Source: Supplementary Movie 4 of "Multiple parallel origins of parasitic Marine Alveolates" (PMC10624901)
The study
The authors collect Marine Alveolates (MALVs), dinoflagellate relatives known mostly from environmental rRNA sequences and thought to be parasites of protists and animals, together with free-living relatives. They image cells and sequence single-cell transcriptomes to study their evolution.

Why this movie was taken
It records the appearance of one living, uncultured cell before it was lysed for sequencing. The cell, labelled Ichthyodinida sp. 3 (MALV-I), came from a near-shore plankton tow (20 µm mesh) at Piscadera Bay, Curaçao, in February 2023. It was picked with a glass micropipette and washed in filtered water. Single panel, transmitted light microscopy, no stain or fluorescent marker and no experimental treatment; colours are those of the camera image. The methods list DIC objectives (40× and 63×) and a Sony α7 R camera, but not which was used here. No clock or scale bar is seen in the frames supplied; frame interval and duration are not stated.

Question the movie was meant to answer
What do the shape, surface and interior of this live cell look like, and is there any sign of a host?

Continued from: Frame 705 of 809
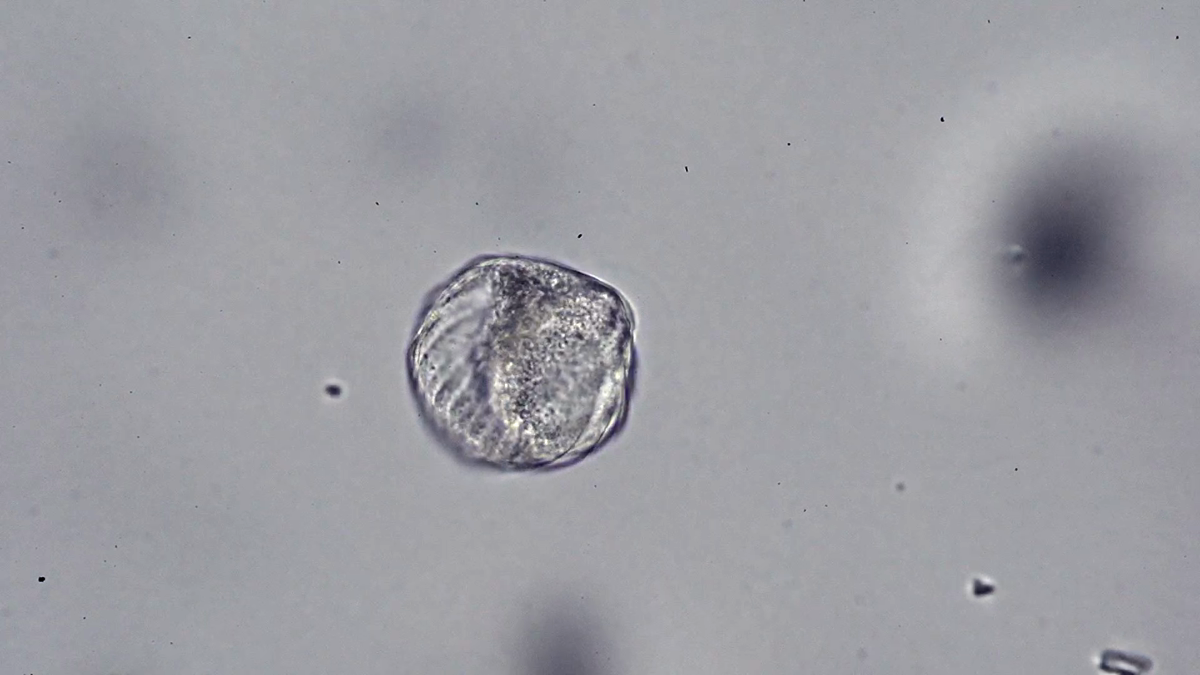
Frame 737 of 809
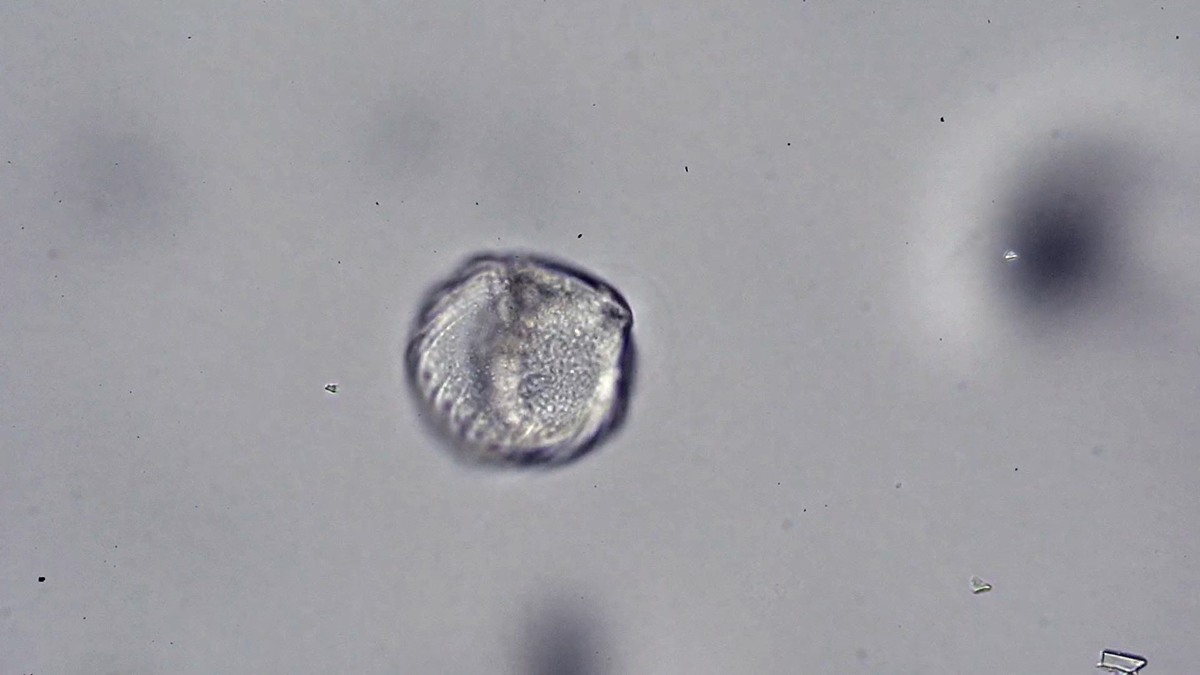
The cell keeps its shape while focus sinks onto its deeper face, pausing only briefly midway, and slide particles come sharp at the end. Granules beneath the fan-side compartment and dots under the opposite flank show no obvious displacement across the pause, but it is too short to be a strong test of streaming. Both then turn from dark to bright, an optical reversal and not a change in their contents.

At the dark-body end, the darkness breaks into granules and two small ring-like bodies at different depths. The shallower one is the ring seen on both earlier passes, in the same place, so it is probably a lasting vesicle or droplet; crowded inclusions may explain much of the darkness.

On the opposite flank, curved ridges thin and fade over the centre, leaving stippling, but stay clear along the margin towards the fold pole. Central folds may be shallower, or simply lose contrast in focus. The shoulder lip again overhangs a dark cleft, which supports an infolding extending onto this deeper side. No flagella or host appear.

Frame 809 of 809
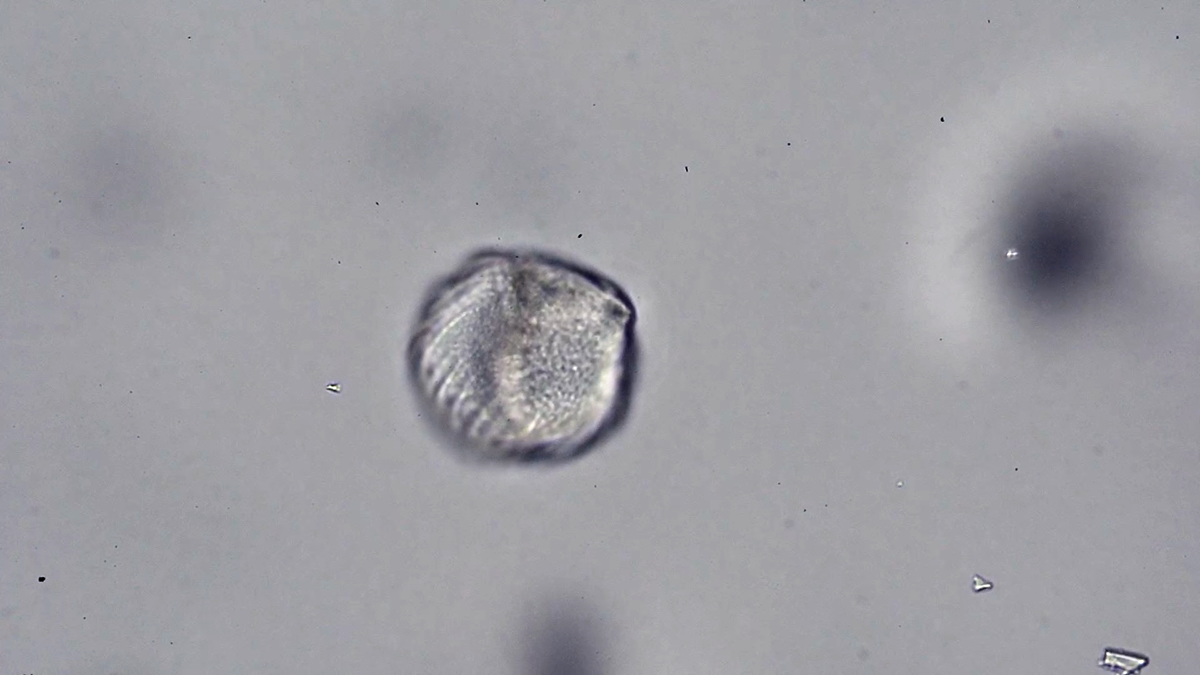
The cell ends the recording intact, keeping its shape while focus sinks slightly farther through its deeper face and then nearly settles. Compared with its first view at this level it lies about 5% of its width farther towards its dark-body end, relative to the slide particles, and is turned by about two degrees; such slow movement is probably passive drift. Narrow ridges regain contrast across the flank opposite the fan and near its margin, so their fading over the centre was probably largely optical and is weak evidence for shallower folds there. Short oblique streaks near the fold pole again suggest that folding extends beyond that flank. On the fan side, the granules soften to fine mottling without shifting across the sheet, as expected if cytoplasm holds them in place.

Over the whole movie, the evidence favours a stably folded covering around vacuoles and unevenly distributed granular cytoplasm. Cortical pleats could provide stiffness or spare surface, but a wrinkled envelope remains possible. The nucleus and granule contents stay unidentified. No flagella, swimming or attached host was seen; this fits a free stage or one released from a host. It cannot exclude ingested host remnants, a host-derived envelope, or even a host cell with a hidden parasite, since related infections often escape light microscopy (PMC11468006).

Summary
This protist is a rounded, vacuolated cell with a strongly folded covering. No time scale is given, so I cite frames. Focus passes repeatedly through the cell, and nearly all the change reflects depth. Around frames 79 and 605, the near face shows a fan of folds converging on one pole. At mid-depth (209, 237, 541, 667), a dense granular band separates two clear compartments, probably vacuoles, with granules lining the band's edges and thin threads crossing the compartment opposite the fan. The deeper face (307, 401, 485, 809) carries a granule sheet on the fan side and narrow oblique ridges on the other. Folds, threads, granule sheet and a small ring-like body in the band return in place on later passes. Steady views (about 275–289, 643–661, 785–809) show no streaming, so cytoplasm probably holds the granules still. Folding could stiffen the cell or store surface; shrinkage is an alternative. The cell stays intact, without visible swimming, contraction or beating. Compared at matched focus, it drifts about 6% of its width relative to slide particles and turns about three degrees between frames 1 and 695, with none between 541 and 643. That is a real displacement, and probably passive.

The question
The movie answers this partly. Shape is clear throughout: rounded, slightly angular, notched at one shoulder (25, 209, 541). Surface relief is also clear: converging folds (605), dents in the margin where folds meet it (209, 541) and ridges on the deeper face (401, 809). Whether these belong to the cell's own cortex or to an envelope remains open. The interior is only partly resolved: the granular band and clear compartments are plain (1, 209, 237), but the nucleus, the dark body and the granule contents cannot be identified. No attached host or host tissue is visible in any frame. In the study's companion movies of two relatives labelled with their hosts, a recognisable dinoflagellate encloses a rounded body, probably the parasite; no such nested body is seen here. That fits a free or released stage. It cannot exclude ingested remnants, a host-derived envelope, host material removed during collection, or that the visible cell is itself a host: in a survey of related parasites in dinoflagellates, only five of 14 infected cells were recognised by light microscopy (PMC11468006).

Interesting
1. Folds differ between faces: the fan converges on one pole on the near face (605), but ridges on the deeper flank run roughly parallel and trend towards the opposite, dark-body end (401). This could mean folds running from pole to pole, a spiral cortex, or slack gathered at an attachment point; no single fold can be traced right round. I am confident of the relief, not its cause. Scanning and thin-section electron microscopy, tubulin staining and gentle osmotic swelling of fresh cells would help.

2. Granules are uneven: a dense sheet lies beneath one compartment, with sparser dots opposite (271, 485, 809). This could be polarised reserves, vesicles or leftover food. I am fairly sure of the distribution and unsure of the contents. Lipid and acidic-compartment dyes, or Raman microscopy, could identify them.

3. No internal transport is visible during steady focus (275–289, 643–661). The cell could be quiescent, or stressed by handling; slow movement could be missed. My confidence in any cause is low. Timed imaging at fixed focus, with viability and DNA stains, would test this and locate the nucleus; culturing sibling cells could reveal spore formation.

